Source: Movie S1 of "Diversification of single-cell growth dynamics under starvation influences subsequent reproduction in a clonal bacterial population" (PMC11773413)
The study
The authors follow single Escherichia coli cells in clonal microcolonies by time-lapse microscopy while the glucose supply is switched. The cells sit in microchambers etched in a coverslip and covered by a semipermeable membrane; medium flows above it, so nutrients can be changed while the cells stay in place.

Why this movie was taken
It shows one representative wild-type microcolony through the whole experiment, at 30°C: M63 minimal medium with 0.02% glucose (0 to 6 h), M63 without glucose (6 to 78 h), then 0.02% glucose again (from 78 h). Single panel, greyscale sfGFP fluorescence. sfGFP is expressed from a constitutive promoter on the chromosome and is used to find cell outlines, not as a reporter of a particular process. Images were acquired every 10 min (first 24 h and last 10 h) or 20 min (in between); the movie may not include every image. The printed clock (h:min:s, 00:00:00 to 86:20:00) and glucose label give time and condition. Scale bar 5 µm.

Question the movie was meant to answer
How do individual cells and the microcolony behave in each nutrient condition, and do the cells behave alike?

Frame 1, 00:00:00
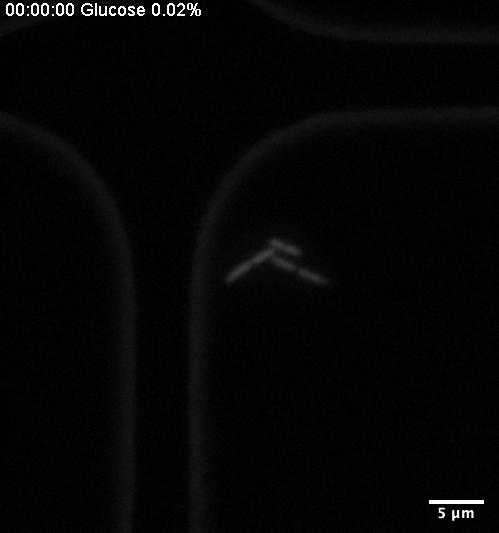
These rods are wild-type *E. coli*, apparently the descendants of a single founder, held beneath a membrane that lets medium diffuse in while keeping relatives side by side. Glucose is their main carbon and energy source: in *E. coli* the phosphotransferase system imports and phosphorylates it, and glycolysis and respiration turn it into ATP and precursors for ribosomes, protein and envelope. Each rod elongates by inserting new wall along its sides, then FtsZ directs a septum at midcell. At 0.02%, about 1 mM and renewed by flow, glucose should be far above what uptake needs, so growth is probably not sugar-limited.

The experiment removes that supply for three days, then restores it. It asks whether genetically identical neighbours stop, survive and restart alike. From other work, starving cells raise ppGpp and RpoS, curb ribosome synthesis and live on internal reserves or material released by dead neighbours.

For now the microcolony is young and looks healthy: about five intact rods, each roughly 2.5–3 µm long. The pair nearest the chamber wall is still joined at a narrow waist, and another pair lies end to end, as expected after recent divisions. All cells contain sfGFP, which here mainly marks their outlines. One frame cannot show growth rate.

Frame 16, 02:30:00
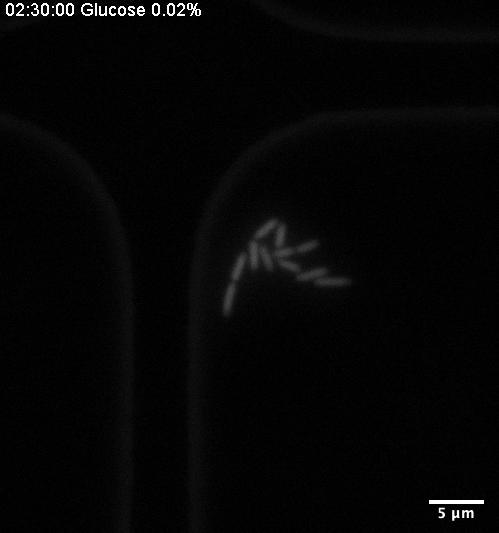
The microcolony is growing on glucose. Every rod present at the start has divided, and one daughter of the uppermost rod has divided again, taking it from five cells to eleven. Summed cell length also roughly doubles, so this is real biomass growth rather than existing cells being cut shorter. The implied doubling time, a little over two hours, is only a rough estimate from so few cells, but it fits *E. coli* building everything from glucose and salts at 30°C.

Relatives divide out of step. The uppermost rod splits first, within about 20 minutes, and one of its daughters splits again about two hours later; the outer pair follows around 50–80 minutes, and the rod nearest the wall divides only after two hours, having become the longest. These cells probably began at different cell-cycle stages, so timing alone does not show different growth rates.

Once separated, sisters pivot at their shared poles and slide alongside neighbours. Elongation probably drives this by pushing against cells and the confining membrane, opening the chain into a loose fan. No cell is lost.

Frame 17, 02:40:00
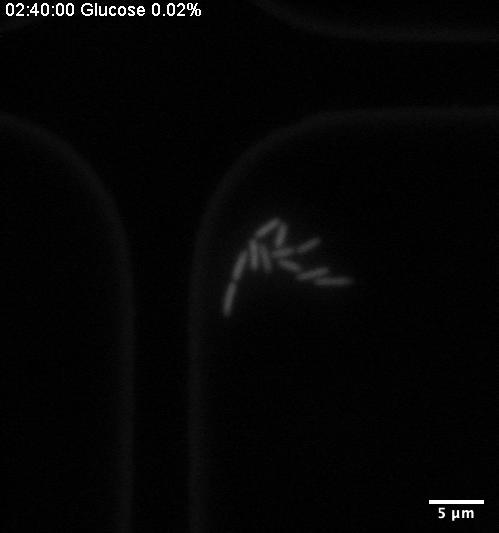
The microcolony continues in the same glucose-fed growth phase, with no completed division or cell loss in these ten minutes; eleven rods are resolved before and after. At the earlier estimate of a doubling time a little over two hours, each rod should lengthen by only about 5%, roughly 0.1 µm. That is too little to measure here, so unchanged lengths do not mean growth has paused.

The clearest change is in the two sisters lying end to end on the upper arm of the fan, which had only just divided. The outer one tilts away from its sister and a dark gap opens between their poles. Their envelopes have probably finished separating: in *E. coli*, amidases split the septal peptidoglycan, freeing daughters to pivot. A small push from growing neighbours could also have turned the cell. Other relatives hold their positions, including the end-to-end pair nearest the wall.

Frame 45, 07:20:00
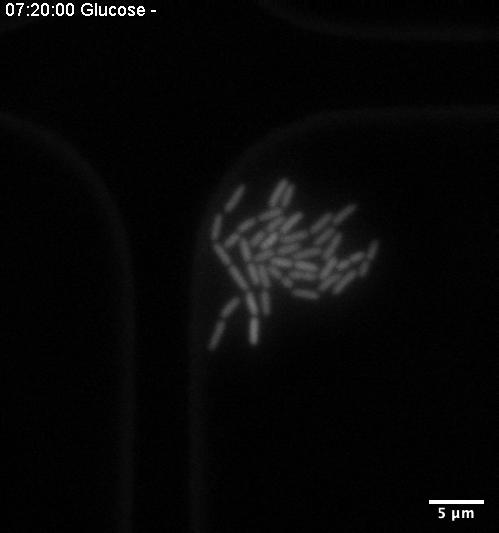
The microcolony grew until its glucose was withdrawn at 6 h, then nearly stopped. It expands from 11 to roughly 40 rods, a doubling time near two hours, with no visible cell loss. Elongating relatives fill the fan into a mostly single-layered patch, while chains buckle at their pole-to-pole joints.

The area covered by cells stops rising within about 10–20 minutes of the switch and stays flat to 07:20, whereas fifty minutes of fed growth would add about a third more. In other work, *E. coli* moved abruptly from glucose to carbon-free medium also stops elongating within minutes (PMC13639054). This suggests the cells hold little carbon they can use for growth; SpoT-dependent ppGpp then curbs ribosome synthesis while cAMP-CRP turns on scavenging genes.

Division outlasts elongation: several long rods, including the outermost one opposite the wall, one in the chain facing the wall and one in the interior, split into short daughters without getting longer overall. These cells had probably already segregated their chromosomes and begun septa. Such reductive division raises cell number without biomass, so the count slightly overstates growth. All rods keep their sfGFP, so none has visibly lysed.

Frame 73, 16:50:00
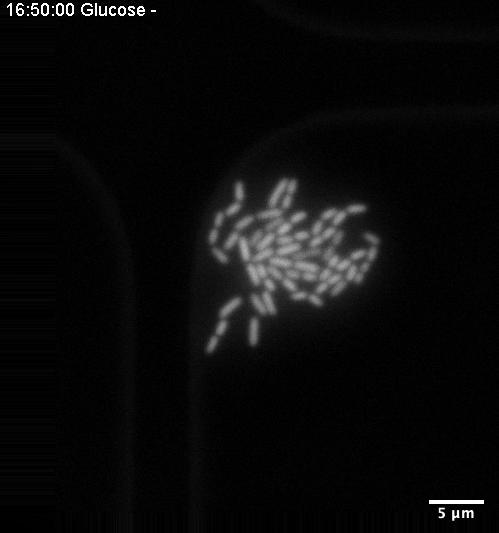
The starved microcolony has almost stopped expanding, but its cells keep dividing, so similar biomass is shared among more, shorter rods. Count rises from roughly 42 to about 59 while typical rod length falls by about a third. The divisions are staggered: the upper rod near the wall splits by 08:20, many others between 10 and 15 h, the lowest rod nearest the wall only around 16 h. Some, like the isolated lower rod, have not split. Other work also finds such division continuing for about 10 h after growth stops, mostly in the longer cells (PMC13639054). Septa already begun at withdrawal cannot easily explain the latest divisions; these cells probably finished replication and segregation first, paying with reserves or recycled material.

Not all survive intact. One rod in the chain facing the wall, bright at 14:00, is a faint smear by 15:10 and soon gone, probably lysing and leaking its sfGFP. About five in the interior look dim, but they have gained sfGFP too, only less than their neighbours.

Most cells brighten, especially after 09:40, while the chamber wall does not. sfGFP synthesis probably continues without dilution by growth, though cytoplasmic shrinkage, as in other starved *E. coli*, could contribute.

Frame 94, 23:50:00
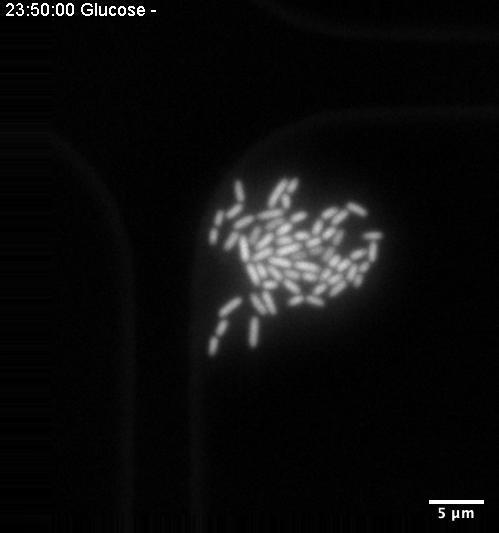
The starved microcolony has moved from shortening its cells to mainly maintaining them. I see no clear new division among the bright cells in these seven hours, and the isolated lower rod still has not split, so reductive division has probably run its course. Count stays near 59 and summed rod length rises only about 5%, so any recycled or outside carbon supports very little net growth.

One more rod dies: the lowest member of the chain beside the upper wall starts to dim after 19 h, is clearly dim by 20:30, a faint smear at 21:30 and then gone, while its sisters stay bright. Fading over about two hours suggests sfGFP leaking through a failing envelope rather than an abrupt burst. The dim interior rods persist and mostly hold their sfGFP, so they are not fading in the same way; their viability is uncertain.

Several rods pivot with little lengthening, notably at the tips of both outer arms and in the upper pair. Late separation of sister poles probably frees them, with weak flow or membrane movement turning them. Survivors brighten modestly, consistent with continued sfGFP accumulation.

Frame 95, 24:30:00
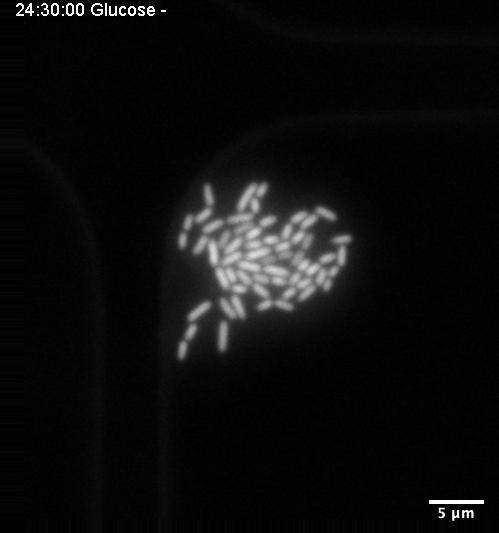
The starved microcolony holds steady: over these forty minutes I see no rod divide, lengthen, fade or disappear. Fed at their earlier rate, these cells would have added roughly a quarter more length, so the unchanged rods and gaps show that growth is at most very slow about 18 hours after glucose was withdrawn; a creep of about 1% an hour would be invisible here. The colony and chamber walls shift together, which is stage movement, not cell migration; within the colony, relatives keep their neighbours and angles, including the isolated undivided lower rod.

The dim interior rods also persist without losing sfGFP, unlike the chain cell that earlier faded away over about two hours. They are therefore probably not in envelope collapse; most seem simply to have accumulated less sfGFP than their neighbours since withdrawal. Retained sfGFP shows that an envelope still contains protein, not that the cell is alive. The intact majority probably spend scarce energy on maintenance, but whether they can regrow remains untested until glucose returns.

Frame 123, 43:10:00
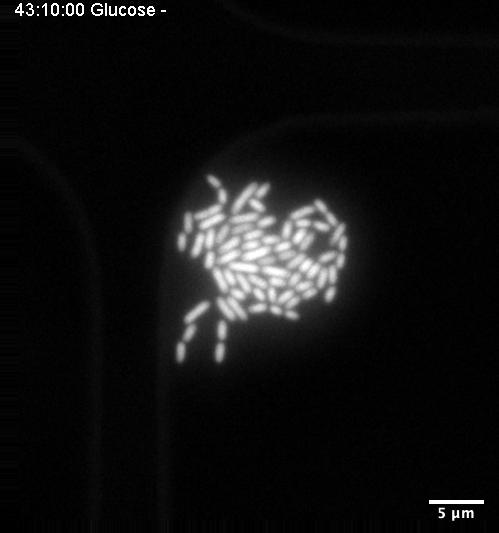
The starved microcolony is clearly growing again, very slowly and with the glucose supply still off. The isolated lower rod lengthens from about 2.8 µm, shows a waist by 33:50 and is two daughters by 37:10, together roughly a third longer than their mother. Rods along the lower margin and outer arm split around 37–40 h, and the upper rod near the wall and the tall one at the colony's inner edge by 43:10. These divisions follow elongation, so they differ from the earlier purely reductive ones. Count rises from about 60 to 68.

Growth is uneven: the lower chain barely lengthens. Summed rod length rises by about a fifth, a doubling time near 65 h for the whole colony and roughly 40 h for the fastest cells. The few rods seen to lyse seem too small a source, so trace carbon in the medium or material from dead cells elsewhere probably contributes.

Cells also brighten while elongating, consistent with continued sfGFP synthesis outpacing this slow dilution. One of the dim interior rods lengthens and brightens too, so dimness did not mark a dying cell there. I see no new lysis.

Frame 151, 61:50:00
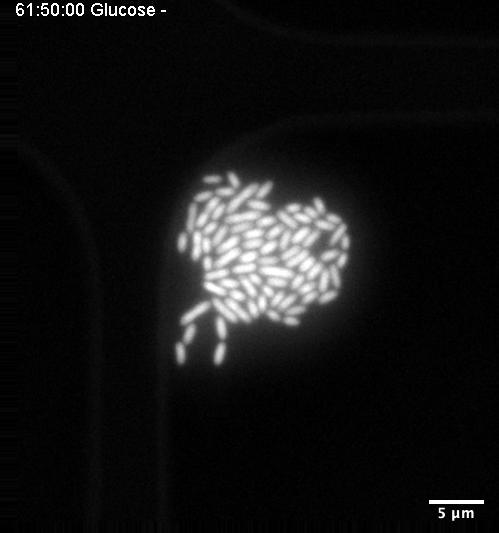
The microcolony keeps growing slowly without supplied glucose, and by 61:50 it has gone more than two days without it. Rods elongate and divide, raising the count from about 68 to about 75–80 and closing gaps in the patch; summed rod length again rises by about a fifth. Two neighbouring wall-side rods near the top divide by about 46:30 and 52:30, and a rod on the arm's inner edge by about 53–55 h. Another wall-side rod lengthens by about a third without splitting.

Growth remains unequal: the three-cell lower chain is almost unchanged, while the nearby two sisters lengthen only slightly. These neighbours share the same chamber, so local supply alone is a less obvious explanation; cell state, age or damage may differ.

Crowding now moves cells: lower-margin rods tuck inward and those at the wall-facing edge swing round around 49–52 h, probably as slow elongation pushes relatives past one another. No cell visibly lyses, which strengthens the case for trace outside carbon over local corpses. The interior dim rods stand out less: some have gained sfGFP, while their brightest neighbours approach the top of the display range.

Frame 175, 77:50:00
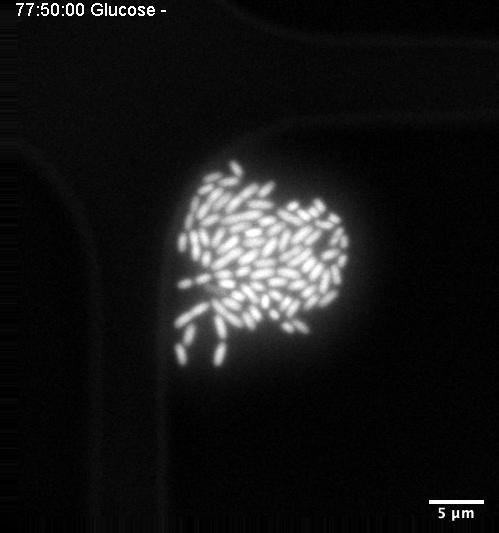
Growth without supplied glucose now fades: from 61:50 to 77:50 summed rod length rises only about 5%, against a fifth in each of the two earlier stretches. The scarce carbon may be running down, or more cells may be shutting growth off.

One more cell is lost. In the notch facing the wall, a rod between growing relatives is bright at 71:10, clearly dim by 73:50 and a faint remnant at 77:50, so its envelope has probably failed and leaked sfGFP. Neighbours may recycle what it releases, but growth preceded this loss, so it cannot explain the earlier elongation.

Just above it, elongating relatives push a short chain out toward the wall, mostly after 67 h. At the lower margin, a rod lying beside its neighbour swings outward around 74–75 h without dividing. Two long interior rods stretch by about 15–20% without visibly dividing, so growth and septation are not equally coupled in every cell.

The outer two cells of the lower chain still barely change, while the inner one lengthens by about 15%, so the chain is not uniformly stalled. As the starvation period ends, cells are in mixed states: growing, nearly idle and dying.

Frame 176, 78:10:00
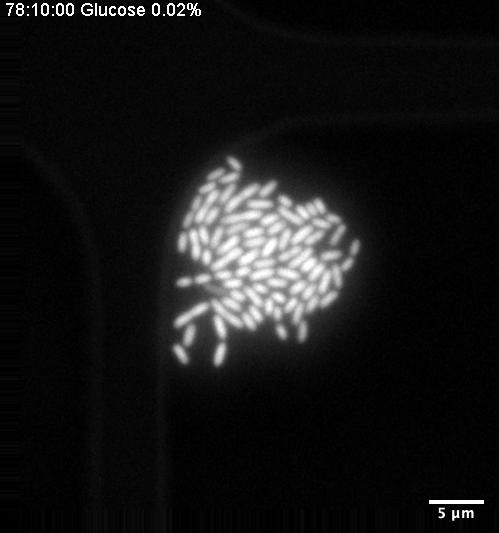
Glucose has just returned, but the microcolony shows no measurable growth response yet. Even at the earlier fed rate, ten minutes would add only about 6%, roughly 0.1 µm per rod, so this interval cannot separate an immediate restart from a lag. From other work, the phosphotransferase system can import sugar within seconds, while lowering ppGpp and rebuilding ribosome and wall synthesis takes longer.

Cells do move abruptly. The two short neighbours at the lower margin part and swing outward, two small rods at the outer edge pivot away from the patch, and the outermost cell of the lower chain tilts. They turn without clearly lengthening, so a disturbance from the medium switch, through flow or membrane movement, is more likely than growth. That several cells at the edge swing together shows they are held only loosely.

The failing cell in the notch persists as a dim rod, so its wall probably still holds its shape around a little sfGFP. No other cell is clearly lost.

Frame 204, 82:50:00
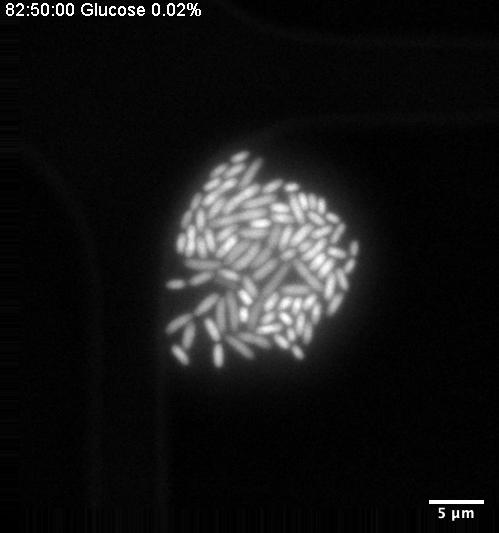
The microcolony has restarted on glucose, but its cells wake unevenly. For over two hours after refeeding they show little net growth; between 80:30 and 81:20 some start to elongate and dim, and by 82:50 many rods in the interior and lower patch are clearly longer and wider. This lag probably covers lowering ppGpp and RpoS and rebuilding ribosomes before growth accelerates.

Growing cells lose sfGFP brightness probably because new volume dilutes the stock accumulated in starvation faster than synthesis replaces it. Short neighbours stay bright, which argues against bleaching or an exposure change. Dimness here therefore marks growth, unlike the earlier leakage.

Bright, short rods persist along the outer arm and in the lower patch beside elongating relatives, so glucose access alone is unlikely to explain the difference; they may be in longer lag or dead. The lower chain's inner cell divides while its outermost cell stays nearly unchanged. Elongation shoves idle cells aside and opens interior gaps.

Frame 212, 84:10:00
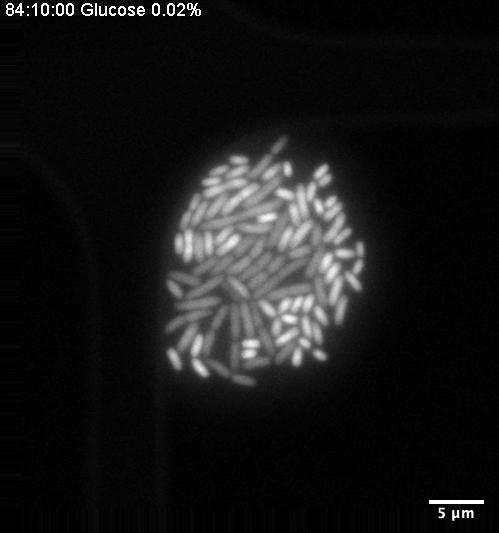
The microcolony now holds two coexisting groups: awake cells growing at close to their pre-starvation pace, and relatives still idle about six hours after glucose returned. Two of the clearest growers, the rod at the upper tip and one in the lower interior, lengthen by roughly 60% in 80 minutes, implying a doubling time near two hours. These cells have probably rebuilt enough ribosomes for normal growth, so their delay was mainly a lag, not a lasting slowdown.

Division follows elongation. A lower-margin rod becomes two daughters by about 84:00, and the upper-tip rod is constricted or split by 84:10. Growing cells dim further, while bright neighbours stay short, consistent with sfGFP dilution.

Growing rods also rearrange the idle ones: two short, bright cells are carried from the lower interior toward the margin and turned side by side without lengthening, while the outer arm is pushed apart. Some dimmer rods among the outer cells suggest later waking; the persistently bright ones may be dormant or dead. I see no clear lysis.

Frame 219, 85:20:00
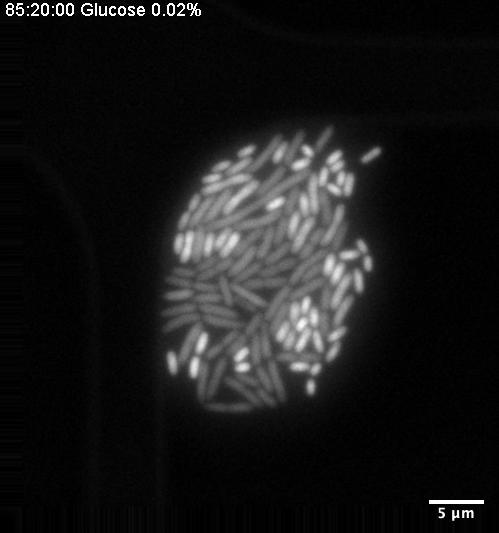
The microcolony's biomass is increasingly made by the lineages that woke early, which are now dividing at a fed pace. Long rods at the wall-facing edge split into end-to-end daughters, mostly by 85:00, and dim growing rods fill the interior and push the lower margin outward. Their sfGFP dims further, as expected if dilution outpaces synthesis.

Waking is still staggered. An interior rod that was fairly bright lengthens by roughly half and dims, and rods on the edge of the lower outer cluster lengthen and dim as well, so some delayed cells were alive but slow to start. By contrast, most of the tight cluster of short rods in that patch barely changes more than seven hours after refeeding; retained sfGFP cannot show whether these are dormant or dead.

Growing relatives carry idle cells, turning the lower bright pair and wedging short cells upward at the tip. Between 85:00 and 85:10 a short rod vanishes from its place on the outer arm, and a lone rod of similar length and brightness appears about 8 µm away, outside the patch. It probably detached there, loosened by growth pressure and moved by flow, so its loss from the arm is not lysis.

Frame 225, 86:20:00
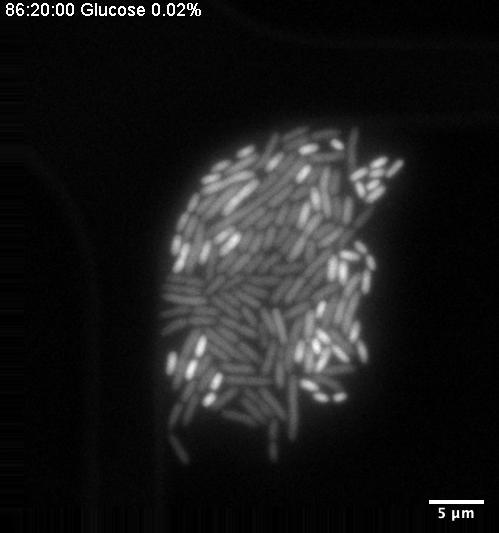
The refed microcolony ends with early-waking lineages supplying most of its growth, while idle relatives survive as intact but passive passengers 8 h 20 min after glucose returned. Roughly a quarter of about 120 cells are still short and bright. The long rod along the lower margin divides by about 85:40. Its relatives then buckle outward, and dim growing rods extend past the old edge. At the upper tip, elongating rods turn to lie along the chamber wall, probably because it blocks them.

This pressure carries a cluster of short, bright cells outward to meet the rod that had detached. The lower bright pair moves about 4 µm without lengthening, so displacement is not waking.

Further members of the lower outer cluster now lengthen and dim, so these were alive but late. The remaining bright cells could be dormant or dead; in other work, starved *E. coli* likewise split into cells that regrow at once, after a delay, or not at all (PMC8858994). I see no clear lysis. Clonal neighbours therefore share the returned glucose but restart over hours, so lag, more than visible death, sets who contributes now.

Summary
Clonal *E. coli* turn glucose into new cell length and divide as they grow; when it is removed, they stop elongating, divide smaller and live on reserves or scavenged carbon. From 0 to 6 h, five rods became roughly 40, doubling in about two hours. Growth nearly stopped within 10–20 minutes of withdrawal, yet staggered reductive divisions raised the count to about 59 by 17 h. Most cells then held nearly steady to about 24 h. Between about 24 and 62 h, many elongated and divided very slowly while others barely changed; growth then faded, leaving about 80 cells at 78 h. Only three clearly lost their sfGFP and probably lysed. sfGFP rose in most cells, probably because synthesis outpaced dilution by growth. Glucose returned at 78 h, but clear elongation began only around 80:30–81:20. Early-waking cells soon approached their earlier rate, diluted their sfGFP and pushed idle relatives aside. Further cells woke over the following hours. By 86:20, dim, growing lineages dominated, with roughly a quarter of about 120 cells still short, bright and unresponsive.

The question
The movie answers this partly. Fed cells grow alike but divide out of step (00:00–06:00). Starved cells mostly stay intact but differ: some shorten by dividing (16:50), some slowly elongate (24:30–77:50) and a few fade. After refeeding, differences are greatest: long, dim growers lie beside short, bright idle cells (82:50, 86:20). Cells are therefore clearly not alike, and the colony's recovery reflects a mixture of lags. The movie cannot show whether cells still bright at 86:20 are dormant or dead, why neighbours differ, or how frequent each behaviour is, because this is one colony without a viability marker.

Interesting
1. Cells grow and divide after a day without supplied glucose, although in another carbon-free device *E. coli* stayed growth-arrested (PMC13639054). They may use trace carbon from the medium, or material from dead cells elsewhere; few visibly died here. In the companion *fadE* mutant movie, one colony also grew slowly to about 44 h, then almost stopped, so fatty-acid oxidation may matter later but cannot be the only source. I am confident of the growth, not its source. Test: purified medium, faster flow, isolated cells, uptake mutants.

2. Idle cells often lie in clusters, notably along the outer arm. Lag may be inherited among relatives, or reflect local conditions or passive sorting by growing cells. In the companion colony starved for only 24 h, nearly all cells had woken about 8 h after refeeding, so longer starvation probably leaves more late cells. Test: trace lineages and compare sister lags with those of equally close non-sisters, across many colonies.

3. Slow growth in starvation may not predict early waking. The isolated lower rod grew and divided while starved, yet its daughters were still short and bright at 86:20, over eight hours after refeeding. The inner cell of the nearby lower chain also grew while starved but woke and divided by about 82 h. With two lineages, my confidence is low. Test: correlate each cell's starvation growth with its lag, adding RpoS or ribosome reporters and an end-point viability stain.

